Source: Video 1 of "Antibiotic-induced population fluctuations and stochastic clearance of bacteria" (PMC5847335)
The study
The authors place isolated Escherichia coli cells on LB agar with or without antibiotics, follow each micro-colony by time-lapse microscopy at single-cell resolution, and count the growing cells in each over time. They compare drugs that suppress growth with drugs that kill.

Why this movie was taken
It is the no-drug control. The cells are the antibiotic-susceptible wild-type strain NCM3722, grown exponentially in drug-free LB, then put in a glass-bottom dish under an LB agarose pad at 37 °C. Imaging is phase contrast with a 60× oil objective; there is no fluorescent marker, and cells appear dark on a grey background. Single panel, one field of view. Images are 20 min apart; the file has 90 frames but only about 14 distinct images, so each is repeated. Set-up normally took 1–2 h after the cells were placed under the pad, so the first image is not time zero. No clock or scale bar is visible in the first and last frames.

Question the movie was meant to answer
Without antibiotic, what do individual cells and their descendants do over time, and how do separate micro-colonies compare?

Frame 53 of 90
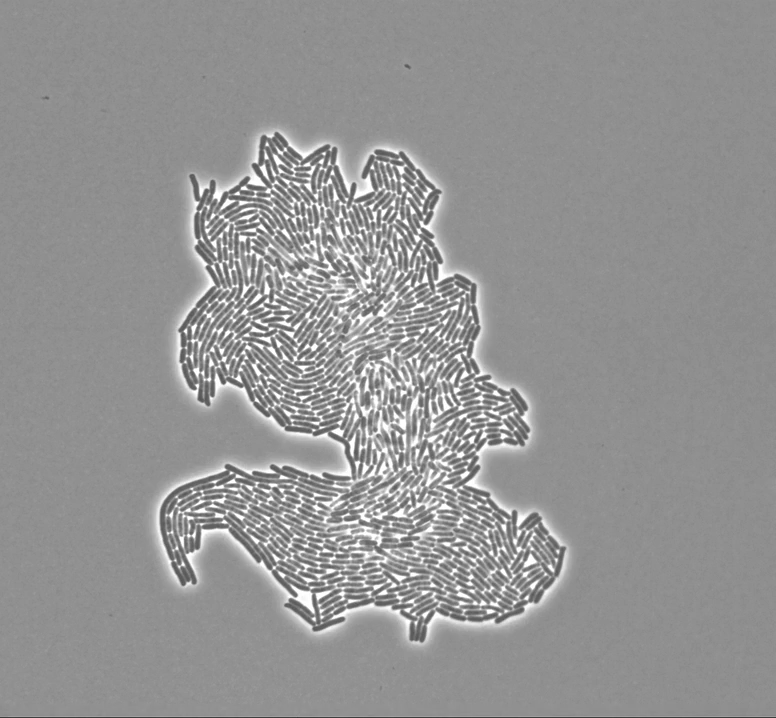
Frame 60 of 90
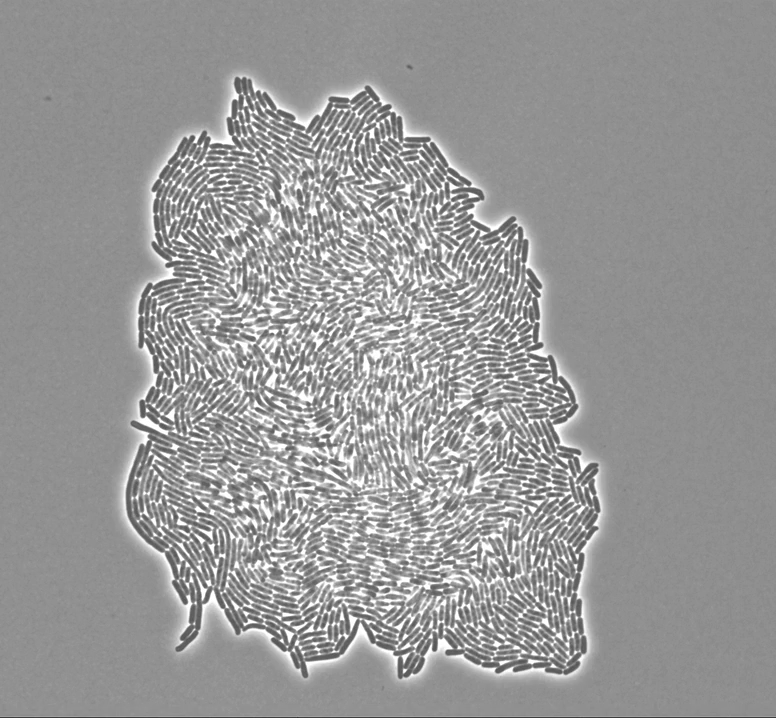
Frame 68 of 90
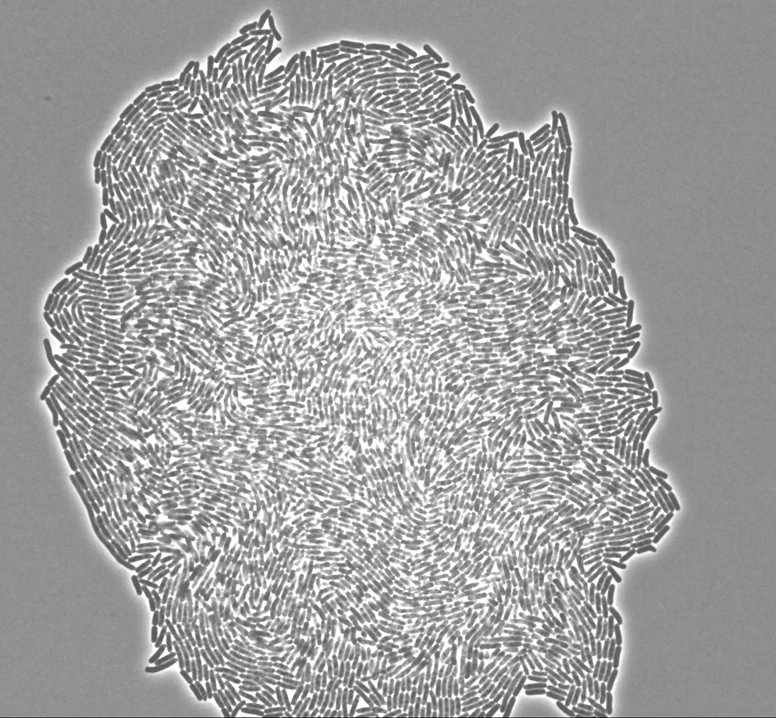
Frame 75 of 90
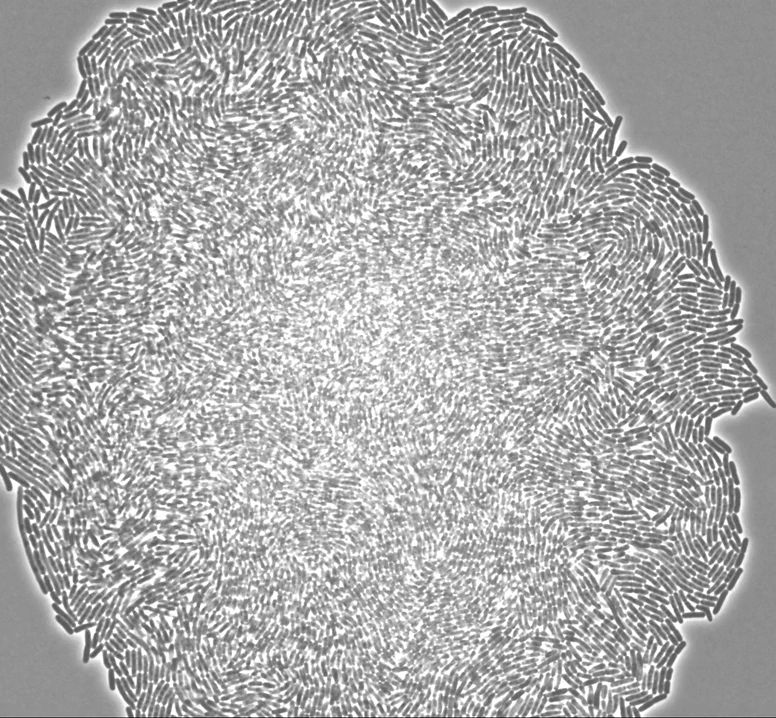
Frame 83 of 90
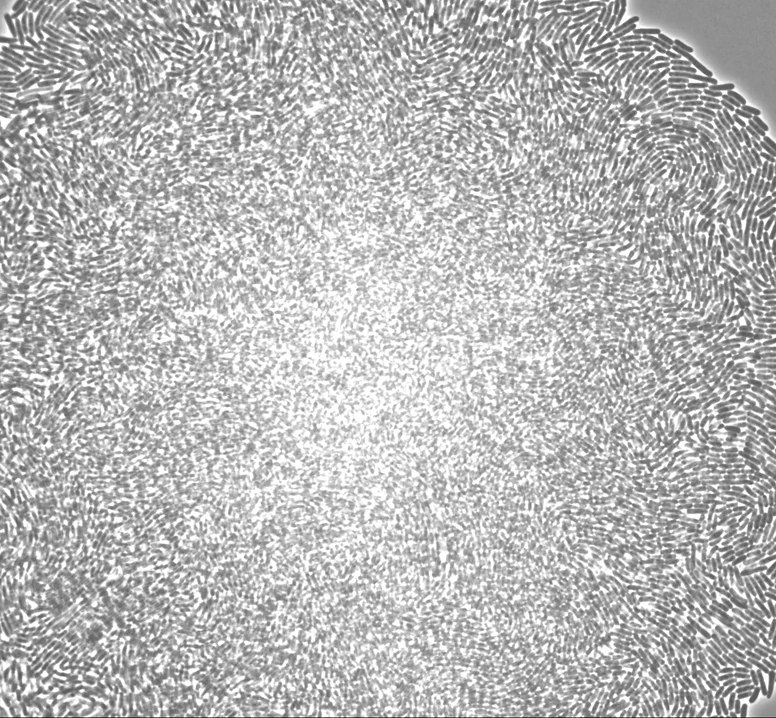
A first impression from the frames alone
Interior cells appear to shrink while the interior is still expanding quickly. Seen: interior rods become shorter, slimmer and paler than rim rods, and the zone widens. Earlier landmark estimates still give about 1.7-fold area growth per image interval at frames 75-83. Inference: if the shrinkage is real, cell number rises faster than area, so division has run ahead of elongation before expansion stalls. Slower growth is known to go with smaller E. coli, and cells leaving exponential growth divide reductively. The unexpected part is the onset near 1,500 cells in a thin, mostly flat colony. Tilting, stacking, defocus and halos could give the same look.

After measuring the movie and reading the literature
Bacteria look smaller where the colony stacks up
In the middle of one untreated E. coli colony the cells look shorter and paler, most likely because bacteria overlap in several layers and break up the picture; real shrinkage could not be tested and is not needed to explain it.

The first reader saw interior rods becoming shorter, slimmer and paler while the colony was still spreading, and suggested that division had outrun elongation. The look is partly there; the inference is not supported. No z-stack or 3D volume exists, so the decisive test cannot be run, and only one drug-free colony was seen.

Measured. In frames 60, 68 and 75 apparent rod length falls from about 17 px near the rim to 13.5, 12.2 and 11.2 px inside, and cells become lighter; segmentation agrees. Slimming is not confirmed: row spacing stays near 6.1-6.75 px and half-depth width near 3.25-3.75 px. Fitted object width does fall, but also in overlays of unchanged cells.

What else happens. At frame 45 rods lie side by side; at 53 rods cross near the seam of the two colonies; by 60 overlap is widespread. The footprint doubled at each image (2.02, 2.08, 2.11, 1.96), then grew 1.67-fold from 53 to 60, at four of four thresholds. Thus 1.7-fold is already a slow-down. Later values, from partial rims, are about 1.3-1.6.

Tests. Overlaying real flat patches, cells unchanged, cut object length from 15 to 6-11 px and profile length from 18 to 11-14 px while spacing barely moved. Shrinking flat patches uniformly to 0.7 cut width from 3.96 to 2.74 px, unlike the interior. Among well-aligned windows, length at frame 68 is 19.2 px near the rim and 18.5 px deep inside.

Against this reading: matched for alignment, a 4-11% fall remains in well-aligned windows and 12-24% in others; that selection favours clear long rods; constant spacing cannot exclude shortening without thinning; overlay without added light does not give the paling; and the chloramphenicol colonies are too shallow to serve as a control. Slower growth could also explain the footprint slow-down.

Conclusion. Stacking, with tilt and halo, is the most probable main cause (about 0.82). Modest real shortening is untested.

Literature. The source paper counts only to a little over 100 cells and none of the figures opened shows layering. E. coli under LB-agarose is known to leave the monolayer near the centre with slower area growth (PMC4208374), to form a layered core with a flat rim (PMC3498271), and to buckle on agar (PMC6411370). The finding is ordinary.

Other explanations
(a) Real reductive division or nutrient/oxygen-driven shrinkage as the main cause: about 0.08. For: slower growth gives smaller E. coli (established); footprint growth slows; a residual fall remains in a check. Against: spacing and half-width constant; overlap visible; unchanged cells give the same fall. A modest shortening alongside stacking cannot be excluded.
(b) Tilting within one layer as the main cause: about 0.05. It shortens projections and keeps width, which fits, but crossing rods show overlap. Not separable from stacking without z data; probably contributes.
(c) Defocus, halo and saturation alone: about 0.05. Blur cut length only from 15 to 12 px and brightening with clipping only to 13 px; contributes to paling.
(d) The footprint slow-down could itself be slower growth rather than stacking; the movie cannot separate them, and timing favours stacking.

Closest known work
Nearest: PMC4208374 (opened, passages). E. coli microcolonies between glass and LB-agarose at 37 C: area grows exponentially until cells invade the agarose near the centre, then observed area growth falls; confocal stacks used. Same geometry and same drop in area growth; here two colonies merge and no z data exist.
PMC3498271 (opened, passages): E. coli O157 goes from monolayer to 2-4 layers in a widening core with a flat rim, by phase contrast and confocal. Differs: strain; its core is described as grey/dense, here paler.
PMC6411370 (opened, passages): buckling and constant single-layer rim on hard agar; notes cell size follows growth rate.
PMC12106844 (opened, passages): interior verticalisation; nutrient and oxygen limits in larger colonies.
PMC6180060, PMC8579308: search listing only, not opened.
Left as new: nothing established. Only an untested possibility of modest interior shortening remains.

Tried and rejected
First segmentation merged cells and gave almost no objects; replaced. First stacking script failed on an empty patch. Object segmentation gave too few objects in Video 2 beyond its rim; profile metric used. Circle fits for frames 68-83 in a check followed the image border and were replaced. A cell count in frames 68-83 was not attempted because outlines are unreliable, so 'cell number rises faster than area' is untested. Depth 0-10 px was left out of spacing comparisons because profiles run off the colony; depth in frames 68-83 is approximate because the colony is cut by the frame. An earlier draft leaned on Video 2 as a negative control; dropped, since its depth range is too small.

